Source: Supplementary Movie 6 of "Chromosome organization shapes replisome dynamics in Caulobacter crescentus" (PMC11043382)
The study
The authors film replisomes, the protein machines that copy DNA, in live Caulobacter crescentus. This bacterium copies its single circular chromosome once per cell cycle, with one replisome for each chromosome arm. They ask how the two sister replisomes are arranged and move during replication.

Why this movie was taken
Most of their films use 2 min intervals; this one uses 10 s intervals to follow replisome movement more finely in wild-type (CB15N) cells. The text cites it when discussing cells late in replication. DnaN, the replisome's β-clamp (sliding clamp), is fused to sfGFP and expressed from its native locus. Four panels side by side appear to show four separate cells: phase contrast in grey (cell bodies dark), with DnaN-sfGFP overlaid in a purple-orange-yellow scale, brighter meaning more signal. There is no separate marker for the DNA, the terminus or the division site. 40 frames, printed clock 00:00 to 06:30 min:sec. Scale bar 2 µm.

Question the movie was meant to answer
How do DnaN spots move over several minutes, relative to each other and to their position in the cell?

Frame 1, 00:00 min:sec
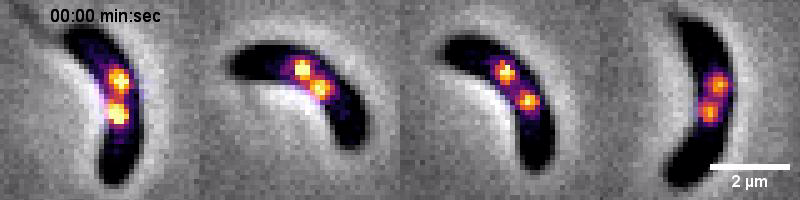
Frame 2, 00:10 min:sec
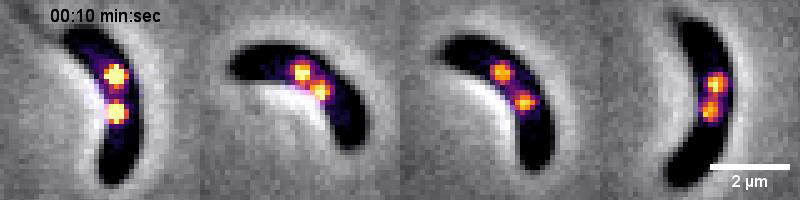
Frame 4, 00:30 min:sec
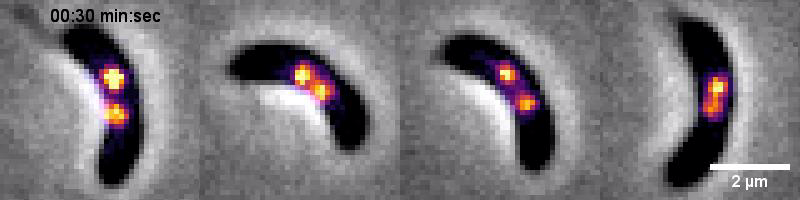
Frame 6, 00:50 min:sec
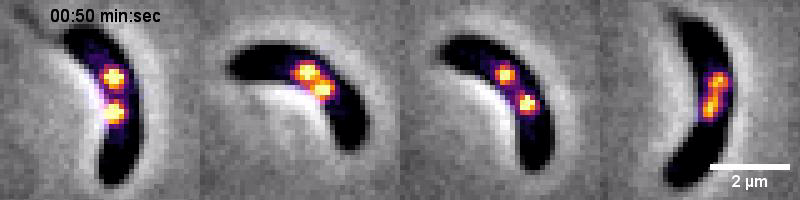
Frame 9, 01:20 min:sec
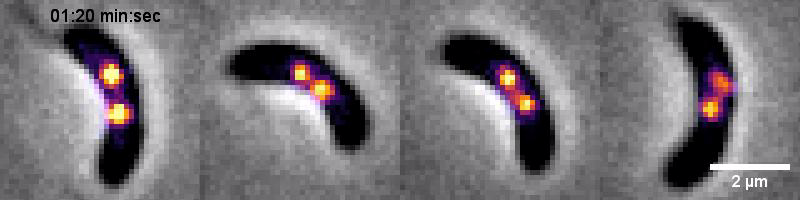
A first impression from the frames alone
Sister replisomes stay paired but approach and part within about 10 s, without a lasting merger. Seen: every pair stays within roughly 0.4–1.0 µm for 6.5 min. Close approaches reverse, often within one frame (rightmost after frames 4, 11 and 27; leftmost frames 26–27; second cell frames 38–39). Known: at a few hundred bp/s a fork copies only kilobases in 10 s, so fork progress cannot drive these swings. Inference: the forks are neither locked in one factory nor free to wander. The pair behaves like two loci on flexible DNA with an elastic limit, perhaps newly copied arms still held together or the remaining uncopied DNA. Film taken at 2 min intervals would miss most of these reversals.

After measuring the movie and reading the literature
One copying machine jiggles beside a nearly parked partner
In four Caulobacter cells late in DNA copying, the gap between the two copying machines flickers within tens of seconds, mostly because one machine keeps moving while the other, at or close to the narrowing division site, moves about half as much, an asymmetry the source paper had already reported.

What this movie cannot test comes first: it has no terminus marker, no non-replicating loci, no fixed cells and no mutant at 10 s. The motion is measured; its cause is inferred.

The reader saw paired clamp spots approach and part within single frames and read them as two loci on an elastic leash. The fluctuation is real in 4 of 4 cells: separation steps are 48-103 nm RMS by the printed bar, against 16-18 nm for simulated static pairs, and the cells barely shift. All named events are present. But frame-to-frame reversal is typical of 1 of 4 cells; cells 1 and 3 keep memory for about 30 s. No pair merges in 6.5 min, yet 3 of 4 drift closer. The scale bar implies 125 nm pixels, against 103 nm in Methods and two other movies, so distances are probably 0.35-0.8 um.

The pair is unequal. In 4 of 4 cells one spot takes about half the step of the other, which supplies 73-82% of the separation change; brightness and fitting noise do not explain this. The cells narrow at 0.60 of their length in 4 of 4, and the quiet spot lies there in 3 of 4. In those three, the mobile spot's step shows no dependence on where its partner is. A fork jiggling in confinement beside a held one suffices; bounded separation (3 of 4) does not require a spring.

Some measurements go against this. In cell 4 the quiet spot is about 0.2 um short of the constriction, it moves more, and the mobile spot's step does follow its partner (0.80+-0.28). In cell 2 the spots move together (0.37-0.55). These leave room for a linkage, but one positive among eight weak regressions is a lead only.

The source paper reports the asymmetry: the replisome at the division site pauses with about 25 nm steps, citing Movie 6, and Fig. 5c plots both distributions. My rescaled medians, 24-36 and 46-73 nm, fall on them. Fig. 7 draws the paused fork. I found no plot of spot-to-spot distance; Supplementary Fig. 23 could be read only as a legend. Rapid splitting and rejoining was counted in E. coli in 2008 with MSD analysis (PMC2288635), and confined, temporarily split pairs since.

The 2 min movies show similar pairs, too few for a wild-type against delta-smc test.

Verdict: real motion, mostly in the source paper and of a known kind. What remains is a relaxation time in two cells and a probable scale-bar error.

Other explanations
1. Elastic tether between the two spots (the reader's), about 20% as main cause. For: bounded separation preferred to a random walk in 3 of 4 (AIC difference 13.3, 6.6, 12.4; cell 4 -0.6); partner dependence in cell 4 (2.9 SE, 1 of 8 regressions, partner dependence absent in the other 7); co-motion in cell 2. Against: no partner dependence in cells 1-3; step correlation near zero in 3 of 4 (0.02, 0.03, -0.08); boundedness alone also follows from one confined spot beside a held one; cell 2's tau of 235 s is poorly determined in a 390 s clip. The regression is weak: each spot's own-position term (-0.29 to -0.79) is inflated by localisation error.
2. Localisation error, drift, focus, display scaling: about 3%. Steps are 2.7-6.4 times simulated noise. Against me: some pixels saturate (clipping modelled), separation correlates with fitted width by -0.24 to 0.40, and the source is a compressed colour overlay.
3. Clamps on DNA rather than a fork: a few percent. Against: 88% of two-bright-spot cells also have paired SSB. For: a shoulder on cell 1's upper spot in frames 19-24, which a two-spot fit ignores.

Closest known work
Nearest: PMC11043382 (source, opened): same cells; unequal mobility and pausing reported and plotted; separation dynamics not plotted.
PMC2288635 (opened): E. coli SSB at 3 s, 30 s, 5 min; 11 fusion-splitting events in 21 frames at 30 s, about 100 nm per 3 s, MSD showing restrained motion. Same kind of rapid approach and parting; differs in species, sisters similarly mobile, real fusions.
PMC11255300 (opened): E. coli DnaN confined, RMSD plateau about 0.25 um; sisters temporarily resolved.
PMC5293282 (opened): transient small separations that always merge, loose linker allowed; slower frames.
PMC9859026 (opened): reviews stochastic separation and remerging.
Left as new: only numbers, namely a 30 s relaxation time of separation in 2 of 4 Caulobacter cells and the apparent scale-bar error.

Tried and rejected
Nearest-colour inversion without a grey term failed at the halo; replaced by an additive inversion, residual 5-7 levels. Noise as the cause: simulated static pairs, rejected. Fixed or separate widths and moments: no change. Random walk against bounded motion: bounded in 3 of 4, undecided in cell 4, and it cannot separate tether from confinement. Partner-position regression: null in cells 1-3, positive for the mobile spot in cell 4. Constriction test: passed in 3 of 4. WT against delta-smc: too few tracks. Repeated frames: none.

